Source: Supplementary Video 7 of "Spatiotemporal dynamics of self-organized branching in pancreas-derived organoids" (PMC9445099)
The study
The authors embed single primary mouse pancreatic ductal adenocarcinoma (PDAC) cells in floating gels of rat tail collagen type I, let them grow into organoids for about two weeks, and film them live at different ages to describe how their shape and internal architecture develop.

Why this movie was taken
It is a close-up of a small part of one organoid late in culture, day 12 to 13, used to look at its interior. The main cell line comes from Ptf1a-Cre/+; Kras-G12D/+ mice; the genotype is not restated for this movie, and no drug treatment is mentioned. It is a single panel: one bright field slice taken on a confocal microscope, in grey, with no fluorescent marker shown, so contrast comes only from how the cells and surrounding gel transmit light. One image was taken every 10 min and playback is 10 frames per second. The printed clock (hh:mm) runs from 00:00 to 16:40. Scale bar 50 µm.

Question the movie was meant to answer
Does the interior of the organoid, including any cavities in it, change over these hours, and if so how?

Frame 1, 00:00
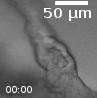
This is a branch of a PDAC organoid, a clonal structure that a single ductal tumour cell has built inside collagen I. Its epithelial cells adhere to one another and meet the collagen at their basal side; the sharp dark outline marks that boundary. In other PDAC organoids grown in collagen, branches hollow out in two ways: cells take in fluid that parts them into clear microlumens, which swell and fuse, or a central cell population dies and leaves darker, debris-filled cavities (PMC11269295). The movie asks whether the interior at day 12 to 13 is still being remodelled in this way, and whether any cavities grow, merge or collapse.

At the start, the branch is a continuous cord roughly 40 to 50 µm wide, swollen in its middle and joined to tissue at both ends. Most of its interior looks cellular. Within the swelling, irregular dark contours enclose an elongated region about 16 µm across its short axis and some 30 µm long. A layer about 10 to 15 µm thick, plausibly a single cell deep, separates it from the collagen on one side. This is probably a small early lumen or a group of them, possibly holding cells or debris, but a cluster of cell borders could look similar. Without apical or junctional markers, polarity cannot be read, and a single slice cannot show whether the space connects along the branch.

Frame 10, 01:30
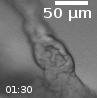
The epithelium is remodelling the inside of the swelling, and the suspected cavity has opened by at most a couple of micrometres. The enclosed region is now about 18 µm across its short axis, against 16 µm at the start, while the contours within it shift over tens of minutes and become more distinct. By 01:30 a curved fold divides it into a rounded compartment beside the thinner wall and a more open part. This fits cells or cell protrusions moving against one another around narrow, irregular spaces, probably through actomyosin-driven changes in shape and adhesion. Several small fluid pockets, still parted by cells, would look similar, and a slight focus change could sharpen these borders.

The outer layer remains continuous and similarly thick, so the collagen-facing wall holds while the interior rearranges. At the lower end of the swelling, a border now runs inward from the basal edge, making that shoulder rounder; it may be a cell–cell boundary. The basal edge beside the thicker wall has moved outward by about 3 µm while the opposite edge has stayed in place. Part of this is a movement of about 2 µm of the whole branch, so it is too early to call it growth.

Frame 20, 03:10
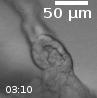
The cells inside the swelling are simplifying the space between them, and the compartment they leave is slowly widening. At 01:30 folded borders split the enclosed region. Over the next hour they shift and lose definition, and by about 02:40–02:50 a single clearer border bounds one rounded compartment, which persists at 03:10. It now measures about 20 µm across its short axis, against 18 µm at 01:30, because the border on the thicker-wall side has backed away while the thin-wall side has stayed put. The likely cause is that cells slid past one another or withdrew protrusions, letting small gaps merge. Cells simply moving through the focal plane could give the same picture. Its texture stays granular, so the compartment may still hold a cell or cell cluster rather than clear fluid.

The contour facing the thinner wall persists, and that wall remains about 10–12 µm thick. The swelling has gained only 1–2 µm since the start, so fluid-driven inflation, if it has begun, is gentle. The basal outline becomes more rounded at its upper end, possibly from slight reshaping or focus change.

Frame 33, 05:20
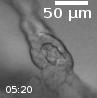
The cells around the suspected cavity are giving it a smoother border, and small pale pockets are opening beside it. From about 04:20 the border on the thicker side darkens and extends into a continuous curve around the lower end of the compartment, while the upper contour arches over and hooks inward. At about 04:20–04:40 a pale patch roughly 10 µm wide appears just below the compartment, outside this curve. At about the same time a narrow pale crescent becomes outlined at the upper inner end, between the thick-wall border and an inner fold. Both look like new microlumens, where fluid is beginning to part neighbouring cells. Pale cytoplasm or tissue entering the focal plane could look similar; the cord further down is losing focus.

The main compartment is about 22 µm across its short axis, up from 20 µm, and the swelling has gained another 1–2 µm, to about 54 µm. Each step is close to the error, but both have moved the same way since the start, so slow inflation is becoming plausible alongside smoothing by cortical tension. The thin wall stays about 10–12 µm thick. The basal outline rounds at the lower shoulder beside it, suggesting the outer cells there are also reshaping.

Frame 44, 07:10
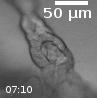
The cells are keeping several small spaces open side by side while these clear and the main one widens slowly. The main cavity measures about 24 µm across its short axis and the swelling about 55 µm, each 1–2 µm more than at 05:20. The pale patch at the lower end and the crescent beside the thicker wall both persist and brighten, the crescent most strongly. That fits fluid collecting in them, although improving focus could add to it. A dark border still separates the patch from the main compartment, and the inner fold still separates the crescent, so they have not merged in this plane. The main space keeps granular contents, so cells or debris remain possible. Its persistence for hours makes a single rounded mitotic cell unlikely, since mitotic rounding usually lasts about an hour.

At the upper end, the arch and the thin-wall contour repeatedly look joined, then overlapping (06:00, 07:10), so the lining there is still unsettled. Shifting cell edges or focus could explain this. The thin wall remains about 10 µm thick. Faint stripes across the thick wall suggest lateral cell borders, but they come and go and may be scan artefacts, so they cannot establish columnar organisation.

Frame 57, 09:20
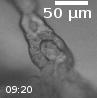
The cells around the main cavity are joining their inner faces into a more continuous lining, and the partitions between the small spaces are starting to give way. From about 08:40, the arch and thin-wall contour meet in one dark border, closing the roof. The inner fold that set off the crescent beside the thicker wall loses about half its contrast between 07:20 and 09:20, and the border above the pale lower patch also begins to weaken. Probably the cell edges between neighbouring microlumens are thinning or withdrawing, though focus could contribute. The cavity is about 25 µm across its short axis, and its roof has moved some 7 µm away from a nearly fixed floor since 05:20. With the swelling now about 57 µm wide, 5 µm more than at the start, this is slow enlargement rather than a constant size.

Above it, curved contours cross the branch, probably edges of cells separating the cavity from the upper segment. In that segment, a dark smear resolves into a pale-centred body about 12 µm wide: a cell, a nucleus, a vacuole or a new microlumen are all possible. The outline of the whole upper segment has been sharpening for hours, so part of this is the body coming into focus.

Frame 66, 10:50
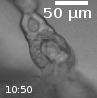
The cells have let the pale lower pocket merge with the main cavity, while those of the upper segment appear to be opening a second compartment. The dark border between pocket and cavity fades from 09:20, and by about 10:00 one pale space runs through both. In other organoids, luminal pressure competes with cell–cell adhesion to control such fusions, with ion pumping the likely driver in pancreatic spheres (PMC12238380); here the driver is not reported. The cavity is now about 26 µm across its short axis, and its interior is paler against the surrounding cells than it was at 05:20, as clearing fluid would make it. Its joined upper lining persists.

In the upper segment, the pale-centred body grows from about 12 × 17 µm to 17 × 21 µm. Most of the gain comes by 10:00: an indented outline with a dark inner fold at 09:40–09:50 becomes a smooth oval, which then enlarges only slightly. Unfolding and then rounding is what fluid entering a small lumen or vacuole would produce, pushing its border taut. A cell rounding for division, a cell enclosed within the tissue, or a body rising into the focal plane could look similar, and faint granules inside keep these open. Cells still separate the oval from the main cavity, so no fusion between those two is seen.

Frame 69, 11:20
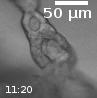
The upper compartment has nearly stopped expanding, while the main cavity goes on widening gently and its inner fold shows again, faintly. The oval is close to its 10:50 size, with at most a slight gain: it looks rounder at 11:00 and narrower by 11:10. If it is fluid-filled, inflow is now probably almost matched by wall tension or leak. Granules persist inside, so an enclosed cell remains possible. It has kept this form since about 10:00 with no visible division, which makes mitotic rounding less likely, though not excluded.

In the main cavity, the fold beside the thicker wall regains a little contrast around 11:00–11:20, at the upper end only and at about a third of its strength at 07:20. A remnant of the partition catching the focus explains this as well as a cell edge bulging inward would, so it is weak evidence for renewed folding. The cavity is about 27 µm across its short axis; its lining on the thin-wall side has moved outward by 1–2 µm, and the swelling has reached about 59 µm. The upper lining stays joined, and cells still separate the cavity from the oval.

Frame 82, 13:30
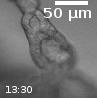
The cells lining the main cavity have lost the last trace of the inner fold, so the crescent it set off now belongs to one open space, which has also grown. The fold weakens over the first hour and is no longer distinct by 13:30. One dark border then runs along the thick wall and turns across the top, bounding a space about 30 µm wide. The thick-wall border has barely moved since 11:20; the gain of about 3 µm comes from the opposite lining moving outward, together with the basal edge beyond it. The swelling is now about 61 µm wide, some 9 µm more than at the start. This favours slow inflation together with merging of small lumens, although the thin-wall edge is blurred and its position less certain.

The upper oval loses its taut form. Its lower border fades from about 12:20 and its top becomes pointed, while its sides stay about 16–17 µm apart. That could be a small lumen losing tension or opening below, an enclosed cell changing shape, or the focal plane moving through it. Between the two compartments, cell contours shift and darken while the cavity's upper lining stays intact, so I see rearrangement there, not fusion.

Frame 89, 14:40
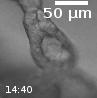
The cells of the upper segment have closed down their compartment, while those around the main cavity have pulled its lining into a smooth arch over a space that is still lengthening. The upper border becomes angular and peaked by 13:40, shrinks to a jagged remnant by 14:20, and at 14:40 leaves little more than a line between cells. Buckling before closure fits a small lumen or vacuole losing fluid and tension, with neighbouring cells moving in. In other PDAC organoids, transient microlumens do deflate as fluid moves along the branch (PMC11269295). The basal edges beside it stay sharp, so this is not simple blurring. The focal plane passing beyond an unchanged body is still possible, as is a cell changing shape.

In the main cavity, the squared upper corner rounds off, mostly by 14:00, as the contours above it draw together into one dark band. The roof moves about 4 µm up the branch while the floor stays in place, so the cavity is now about 50 µm long and some 32 µm wide. Fluid could have passed down from the upper compartment, but that volume would barely widen the cavity, and no connection is visible.

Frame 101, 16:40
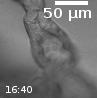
The cells roofing the main cavity have undone the smooth arch of 14:40, so that lining was another temporary arrangement. From about 15:20 the roof's dark band loses its join with the thick-wall border. By 16:00 it has straightened into an oblique line that rises past the cavity into the upper segment, leaving granular, cell-like material in the corner. Roof cells have probably slid or re-formed contacts there; the line could be a cell–cell seam or a narrow cleft extending the lumen, and one blurred slice cannot tell which. The thick-wall border also softens, partly perhaps through focus.

The cavity stays about 32 µm wide or slightly more and the swelling about 61 µm, so enlargement has slowed to near the limit of measurement. In the upper segment, the line left at closure bends, and by 16:20–16:40 curved borders partly outline a pale area about 17 µm across. A compartment may be reopening, but a cell changing shape fits equally well. Over 16 hours the main cavity has roughly doubled its short axis, from about 16 µm, and the swelling has widened by about 10 µm. Small pale pockets opened beside the cavity and merged into it, its interior became steadily paler than its walls, and no fusion with the upper compartment is visible.

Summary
A single tumour-derived clone has built this branch as a cohesive epithelium, with its basal side against collagen and its inner cell faces enclosing a probable lumen. At 00:00 the enclosed region was crowded with irregular contours and only about 16 µm across its short axis. By 03:10 these had simplified into one compartment. From about 04:20 two pale pockets opened beside it, one at its lower end and one as a crescent along the thicker wall. The lining joined across the roof (08:40–09:20), the lower pocket merged with the cavity by about 10:00, and the fold bounding the crescent faded between 08:00 and 13:30, leaving one pale space. Meanwhile the cavity widened steadily, to about 22 µm at 05:20, 25 µm at 09:20, 30 µm at 13:30 and 32 µm or more at the end, and the swelling widened from about 51 to 61 µm. A second compartment rounded up in the upper segment by 10:00, lost its shape from 12:20 and closed by 14:40. By 16:40 the cavity's roof had reorganised into an oblique line. Together this fits microlumens opening, filling and fusing into a larger lumen, with lining cells rearranging as it inflates slowly.

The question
Yes, the interior changes: small spaces appear beside a main cavity, merge into it, and the merged cavity enlarges and clears. This agrees with the supplement's title for the movie, microlumen nucleation and fusion. The outlined cross-section grew from roughly 870 µm² at 05:20 to 1,220 µm² at 14:40, about 900 µm² per day, close to the median swelling rates of 719–792 µm² per day measured for clear, fluid-filled lumens in other PDAC organoids (PMC11269295); fusions were excluded there but not here. No fusion with the upper compartment is visible. One slice without apical or fluid markers cannot prove that these spaces are lumens or measure their volume. The focal plane also crept up the branch, so some sharpening, and part of the late widening on the blurred thin-wall side, may come from sectioning a different level. Widening was nevertheless already under way in the first five hours, while that edge was sharp.

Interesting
First, the cavity grew both by absorbing small pockets and by moving its thin-wall lining outward. I am fairly confident of the geometry, less so that fluid pressure drives it. Ouabain prevents new lumens in these organoids, and blebbistatin reduces their formation (PMC11269295), so pumping and contractility both matter. Applying each drug between pocket opening and merging, with 3D volume tracking and laser puncture, would show which one drives fusion.

Second, the upper compartment rounded, held its shape and closed within about five hours. Fluid pulses that inflate and deflate transient microlumens are known in these organoids (PMC11269295). A vesicle passing through a moving focal plane would look much the same, so confidence that it opened and closed is only moderate. Z-stacks with an apical reporter and a fluid dye would decide.

Third, the oblique line at 16:00–16:40 rises from the cavity into the upper segment. It could be an early cleft that would connect compartments, or merely a cell seam. Confidence is low. Longer imaging with membrane and apical labels, then dye injected into the cavity, would test continuity.

